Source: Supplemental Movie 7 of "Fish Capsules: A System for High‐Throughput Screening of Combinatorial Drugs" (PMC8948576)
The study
The authors use a microfluidic chip to orient living zebrafish larvae without anaesthetic and enclose each one in a small agarose capsule. Capsules are placed in an array of droplets so that organs can be imaged under the microscope and drugs added to many animals in parallel.

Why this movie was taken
It is one of the example recordings of different organ systems made with the method. It is a single-panel red fluorescence view of one larva, taken with a 5x objective. The supplement says it shows blood cells; the line is most likely Gata1:dsRed, which the paper uses to label blood cells red, but the movie legend does not name it. No drug treatment is mentioned. Larvae in the drug screens were 6–8 days old; the age of this one is not stated. The printed clock reads 2 s in the first usable frame and 118 s in the last. Scale bar 200 µm. The interval between frames is not stated for this movie.

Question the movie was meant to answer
What can be seen of the fluorescent blood cells across the body of a larva imaged with this system, and what do they do over time?

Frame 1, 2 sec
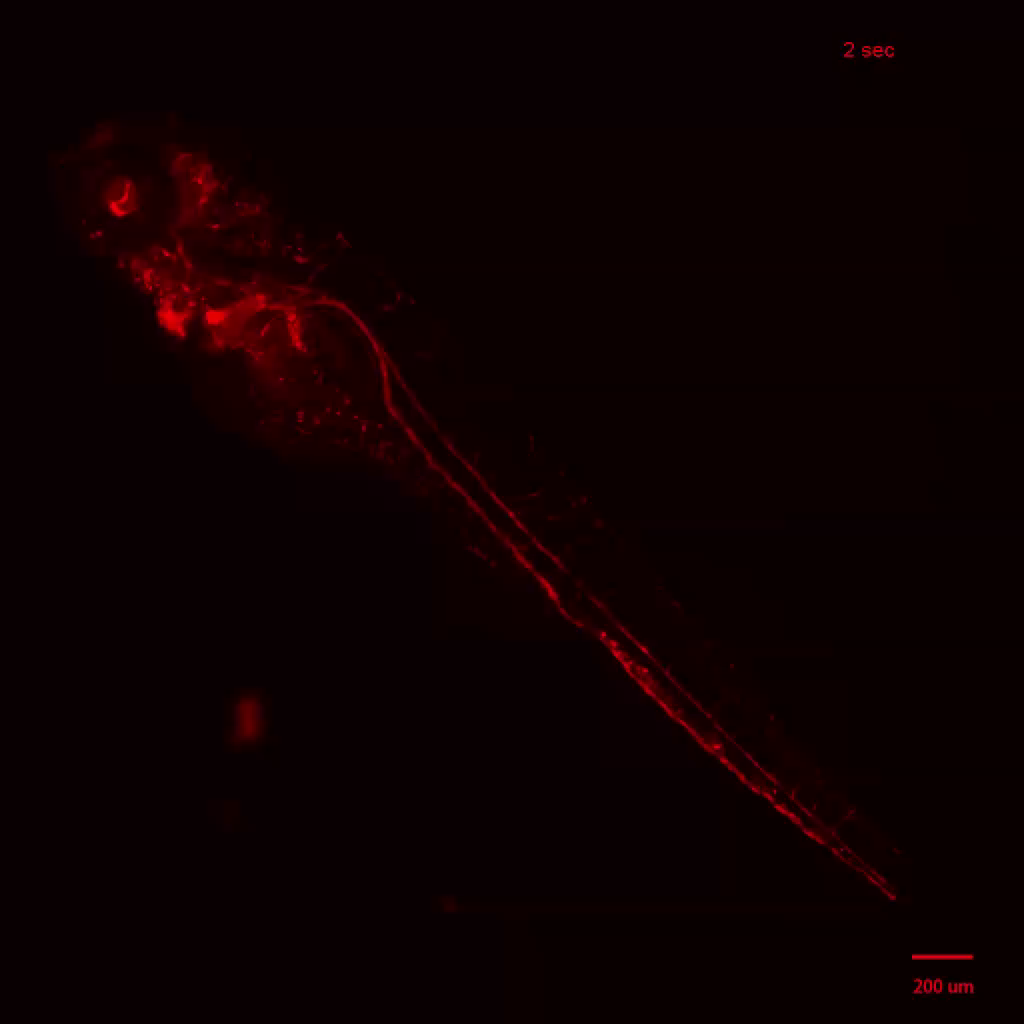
The larva's closed circulation is made visible by its own red blood cells: if this is Gata1:dsRed, the erythroid promoter gata1 fills these cells with DsRed, so vessels show only where cells occupy them. In zebrafish generally, the ventricle pumps blood through the gill arches into the dorsal aorta; blood turns back in the tail and returns by the caudal and cardinal veins to the atrium, with side loops through the brain, eye, trunk segments and gut. The recording asks how much of this circuit can be followed in an encapsulated, apparently undrugged animal.

Here the axial circuit is well filled with cells. Two parallel vessels run the length of the trunk, the dorsal aorta above and the vein below, and the vein becomes thicker and beaded in the tail, where the caudal hematopoietic tissue probably adds resident erythroid cells. The brightest pools, beneath the head, are probably the heart and its venous inflow. The crescent in the eye fits hyaloid vessels around the lens, although lens autofluorescence is possible. Segmental vessels hold only sparse cells, as expected of narrow capillaries. The spots over the belly may be cells in gut vessels or autofluorescence. One frame cannot show flow or heartbeat.

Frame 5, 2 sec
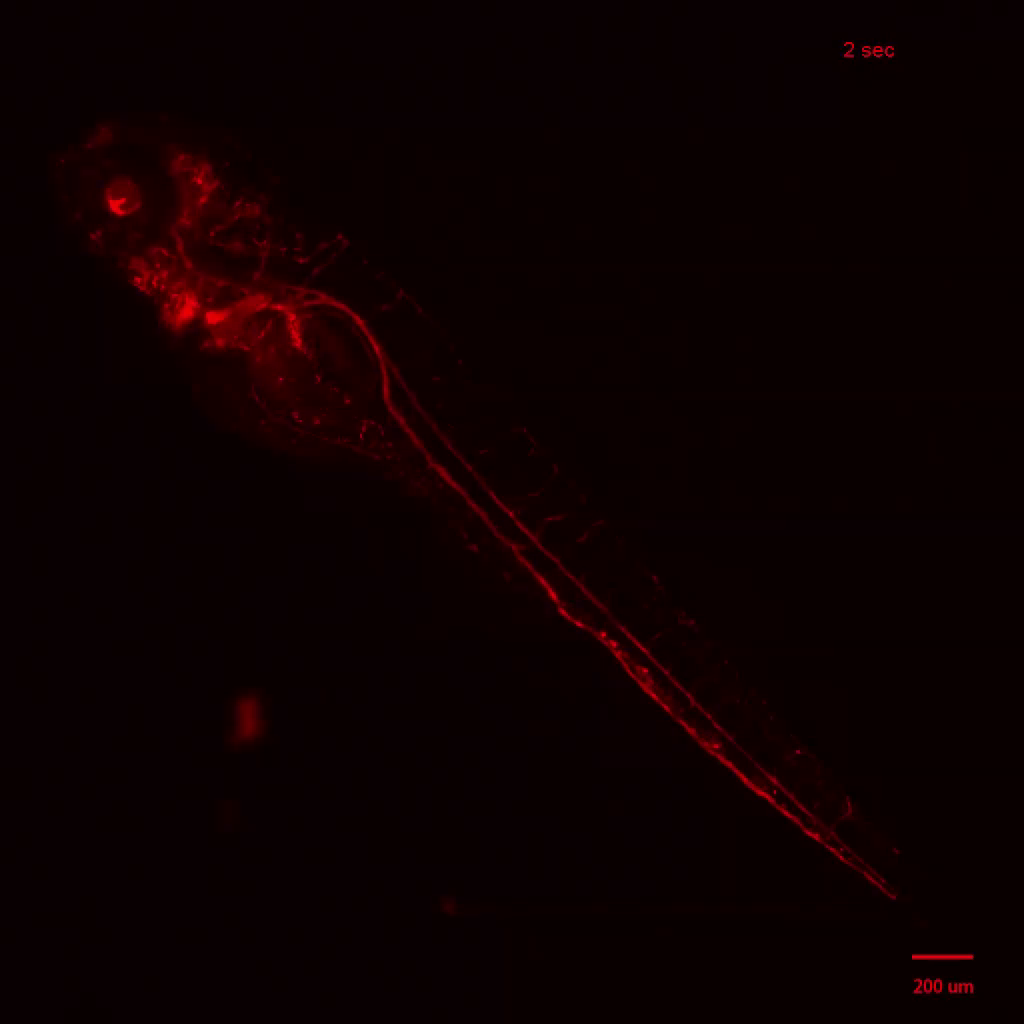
The heart is passing blood between two chambers while red cells keep circulating: the aorta and axial vein stay filled and the small vessels change from image to image. Beneath the throat, the compact front pool, probably the ventricle, loses about 40% of its signal, and blood instead fills the space behind it, next to the steady venous pool. That space is probably the atrium, so what looks like one pool moving is two chambers in different parts of the beat. Separate images are about 0.4 s apart, close to one beat, so this shift must not be read as blood running backward. Heart rate and flow direction cannot be given.

Cells trace fine loops over the hindbrain and occupy different segmental vessels, consistent with sparse cells passing through narrow capillaries, although the softly encoded first image hides some faint cells. Over the belly, thin arcs now appear, which favours blood in gut vessels, but about half of the spots sit at positions that stay bright, so some may be lodged cells or autofluorescence. The eye crescent has changed shape, favouring moving cells in hyaloid vessels. Several bright beads in the tail vein stay put, supporting resident cells in the caudal hematopoietic tissue.

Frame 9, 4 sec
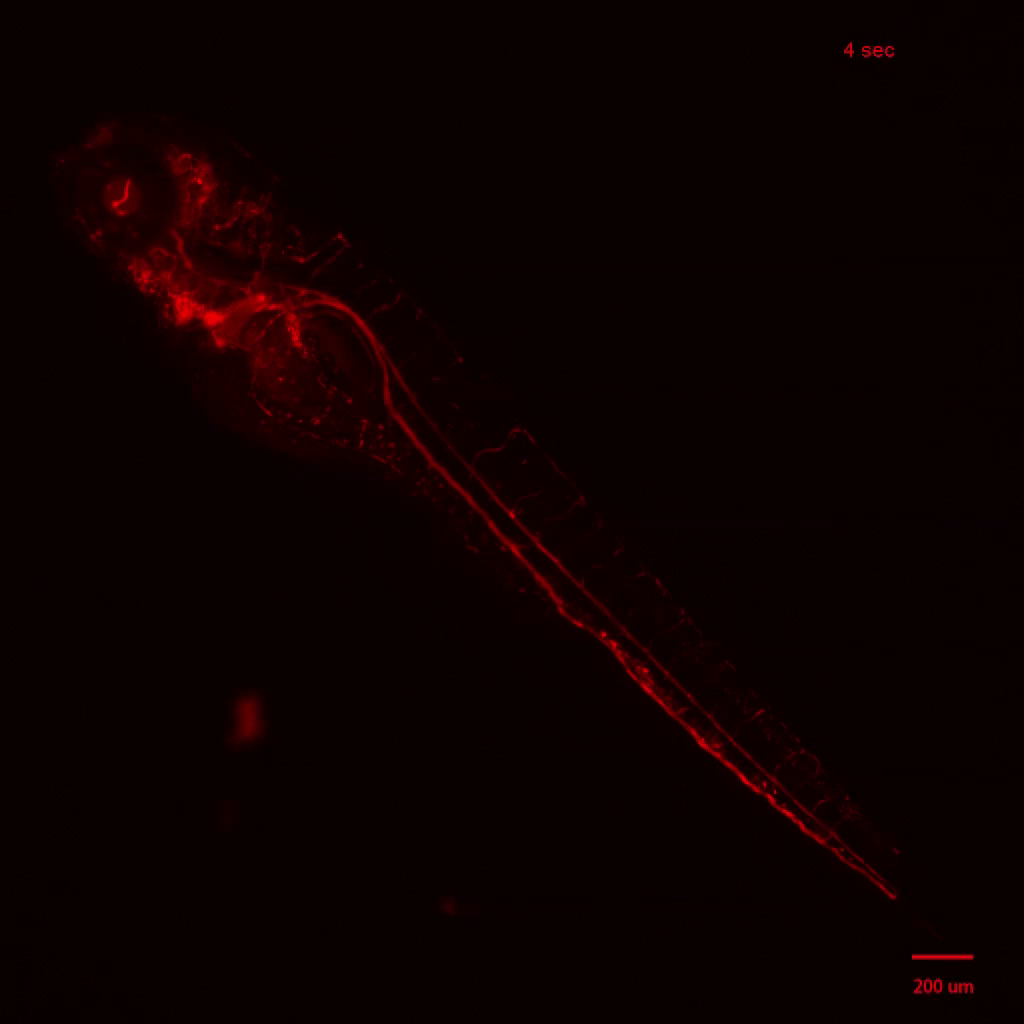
The circulation is feeding its side branches intermittently: red cells enter each capillary in short trains, so a given branch fills and empties within a second or two while the aorta and axial vein stay filled. In the eye, the crescent shrinks to a spot and a bent line then lengthens across the lens, probably cells moving through a hyaloid vessel behind it. In the mid-trunk, a segmental vessel becomes traceable up to the dorsal margin, where it bends into what is probably the dorsal longitudinal vessel. A branch above the gut lights up and then fades. Brief exposure blur could stretch a few fast cells into such lines, so cell number and flow direction remain uncertain.

Beneath the throat, the ventricle is now nearly empty of cells, and blood fills the atrial space behind it and joins it to the venous pool. This fits an atrium filled from the sinus venosus while the ventricle is at its emptiest.

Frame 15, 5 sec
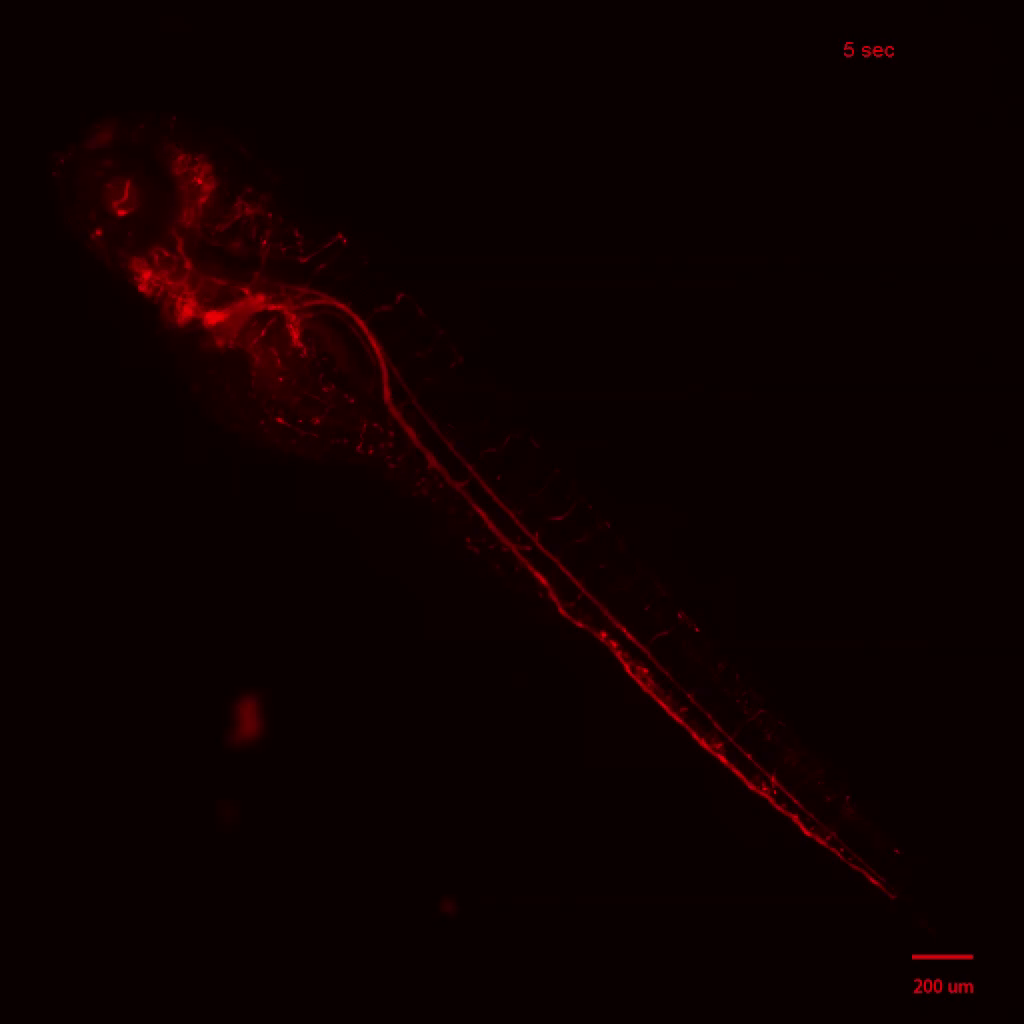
The heart shows nearly the same moment of its beat in successive images, while red cells shift among parallel capillary paths. Beneath the throat, blood still fills the atrium and the ventricle stays nearly empty; only the link between atrium and venous pool thins slightly. Separate images are about 0.4 s apart, close to one beat, so such small differences compare different beats and cannot show whether the atrium is filling or emptying.

In the eye, a second limb opposite the bent line briefly fills, outlining a U around the lens, before the original line dominates again. Cells may be reusing linked hyaloid branches, although the lens probably distorts their image. The mid-trunk segmental loop loses its cells, while one closer to the tail becomes traceable to its dorsal bend, so flow to each small branch varies even though the main vessels stay supplied. Short links also appear between the aorta and axial vein, probably the lower ends of segmental veins draining into it, although flow direction is not resolved. Along the lower belly, cells now outline a different arc, supporting perfused gut vessels.

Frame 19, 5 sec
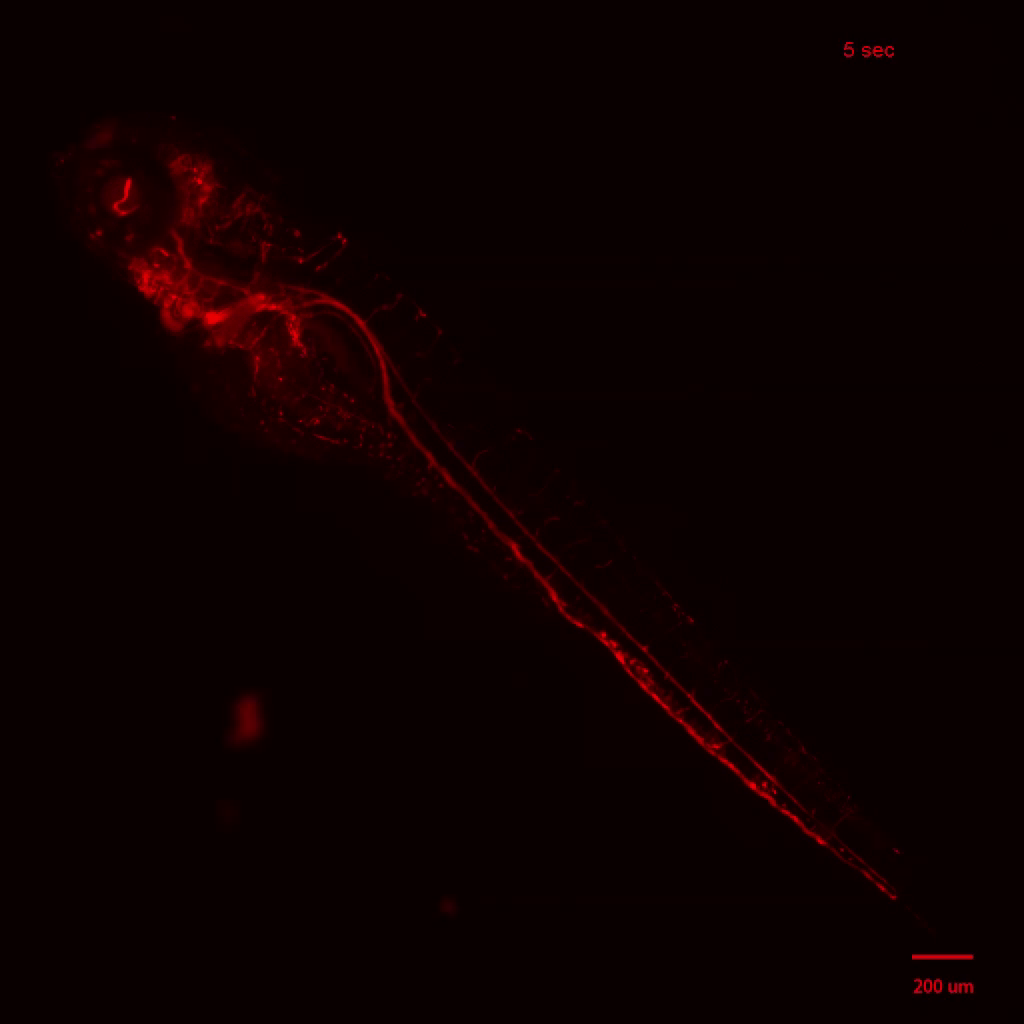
The ventricle is caught part-filled while its arteries carry blood most visibly, and red cells keep redistributing through the head and gut. Beneath the throat, a curved, bright rim appears in front of the atrial pool: this is the ventricle, separated from the atrium by a dark line. At the same time the gill arches are the brightest so far and, like the trunk aorta, look smooth, as expected when fast cells blur. A part-filled ventricle beside fast arterial flow fits ejection better than filling. The images look as if the ventricle were refilling, but they are about one beat apart and can run through the beat in reverse.

In the eye, the bent line gives way to a diffuse disc, then returns brighter with a hooked end. The disc brightens as the line disappears, so much of its glow probably comes from cells behind the lens; the hyaloid network is known to cover the lens's posterior face [PMC4406013]. Along the front of the gut, cells now fill a vertical branch and more of the lower arc, while the mid-trunk aorta–vein link loses its cells, again favouring intermittent capillary perfusion.

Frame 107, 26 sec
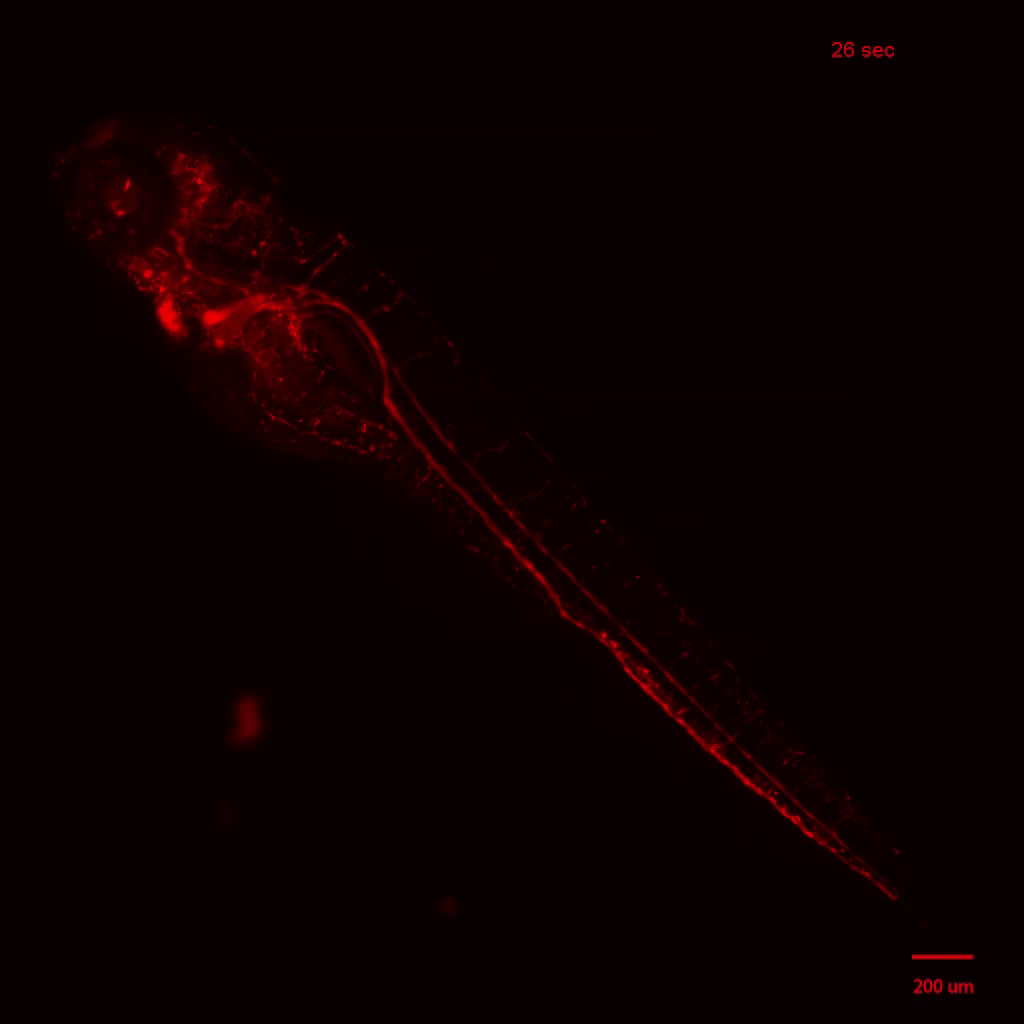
The larva sustains its circulation across these 21 seconds: the same aorta, axial vein, gill and gut routes still carry cells, with no lasting loss of perfusion. The differences mostly reflect where the heart is in its beat. The ventricle is now a compact, bright pool, while the gill-arch vessels have faded to scattered spots, which fits a blood-filled ventricle just before ejection. The trunk aorta also breaks into beads, probably because cells travel slowly enough between contractions to blur less.

A dark gap separates the ventricle from the venous pool. The atrium that held blood there has probably just emptied into the ventricle.

In the eye, the bright hooked line has shrunk to two spots, so hyaloid cells are still passing, although the lens may distort where they appear. The movie holds about 2.5 separate images per second, close to one per heartbeat, so the slow cycle of about 8–10 s seen in the ventricle is a stroboscopic effect and not the heart rate.

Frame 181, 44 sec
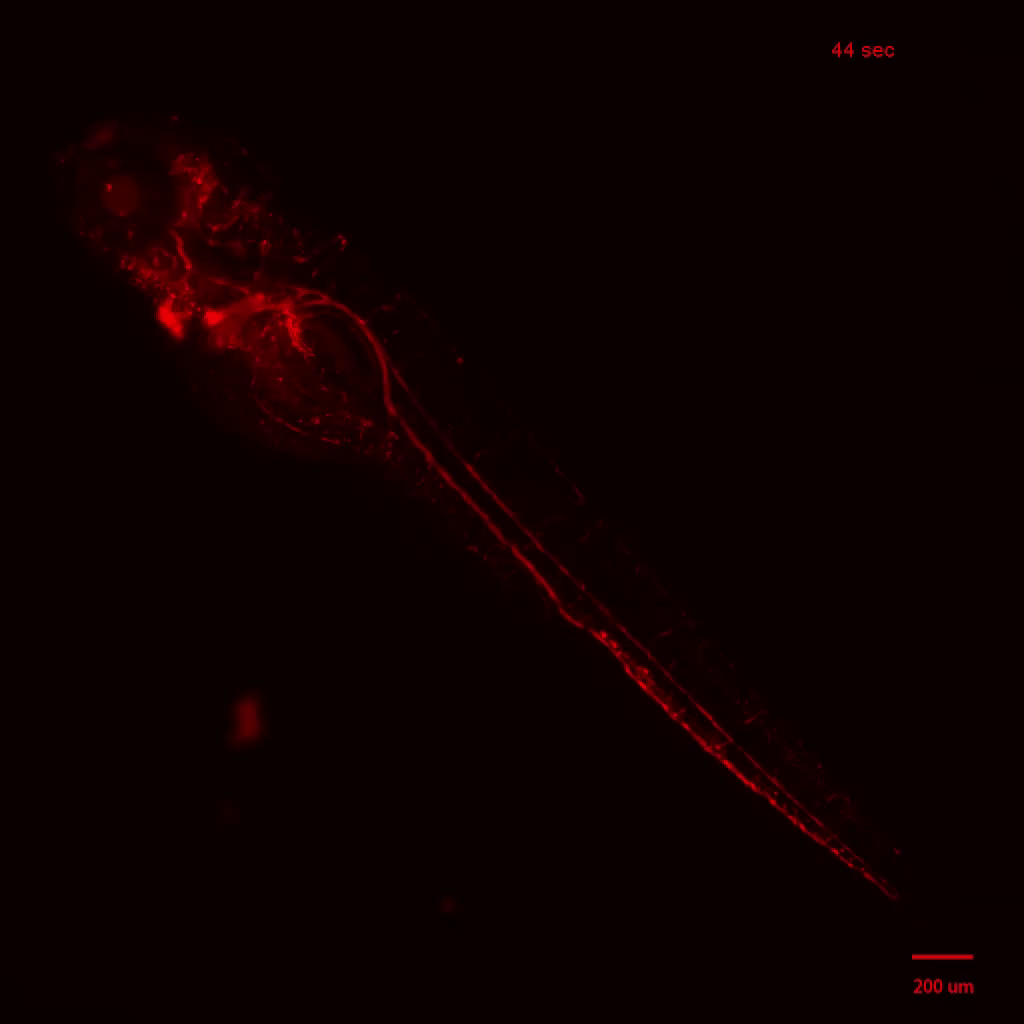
The heart is still driving blood through the larva, and its chambers pass through a consistent set of states: blood fills the atrium and joins it to the venous pool, a curved ventricular rim brightens, and the ventricle becomes a compact pool as the atrial gap darkens. Each image is about one beat after the last, so this run of images is not one beat in order. The gill arches are brighter and the aorta smoother when the ventricle shows only a rim, and both look spotted when it is compact. That places ejection between the compact state and the rim, so the true order is probably the reverse: a full ventricle ejects and thins to a rim while the atrium refills, and the atrium then empties into it.

In the eye, the whole lens disc has flared repeatedly since about 35 s, and now fades to a dim disc with one edge spot. The lens probably spreads light from cells passing behind it, so its glow does not count cells.

The segmental vessels and hind gut look emptier, but this image is softly encoded and loses faint detail, so reduced perfusion should not be inferred.

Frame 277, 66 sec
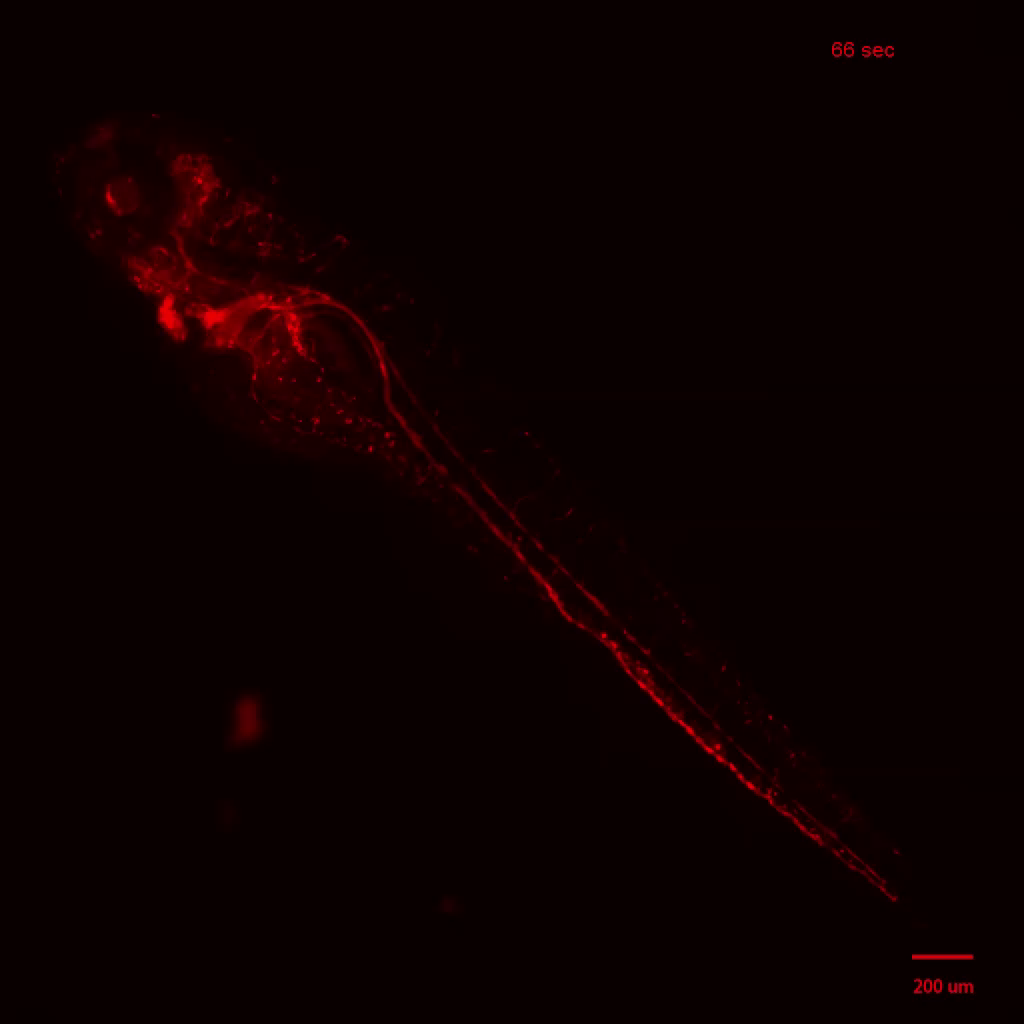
The larva's circulation holds steady over these 22 seconds: the heart, axial vessels, gill arches, brain and gut still carry red cells, with no lasting stasis or loss of a route. The ventricle is compact again, with a darkened atrial gap behind it and the gill arches reduced to spots, the state that fits a filled ventricle just before ejection.

Cells mark the front intestinal branch and the lower arc of the gut, whose streaks give way to separate spots within about two seconds. The last image is softly encoded, which breaks up thin lines, so the spots do not show that the gut cells have slowed. One bright spot appears at successively more tailward positions along the gut over about two seconds, then pauses. If this is the same cell or cluster among many similar ones, it fits the supraintestinal artery, in which blood flows from head to tail in zebrafish larvae [PMC4689221].

In the eye, cells reoccupy the crescent at the lens edge, a pattern seen since the start.

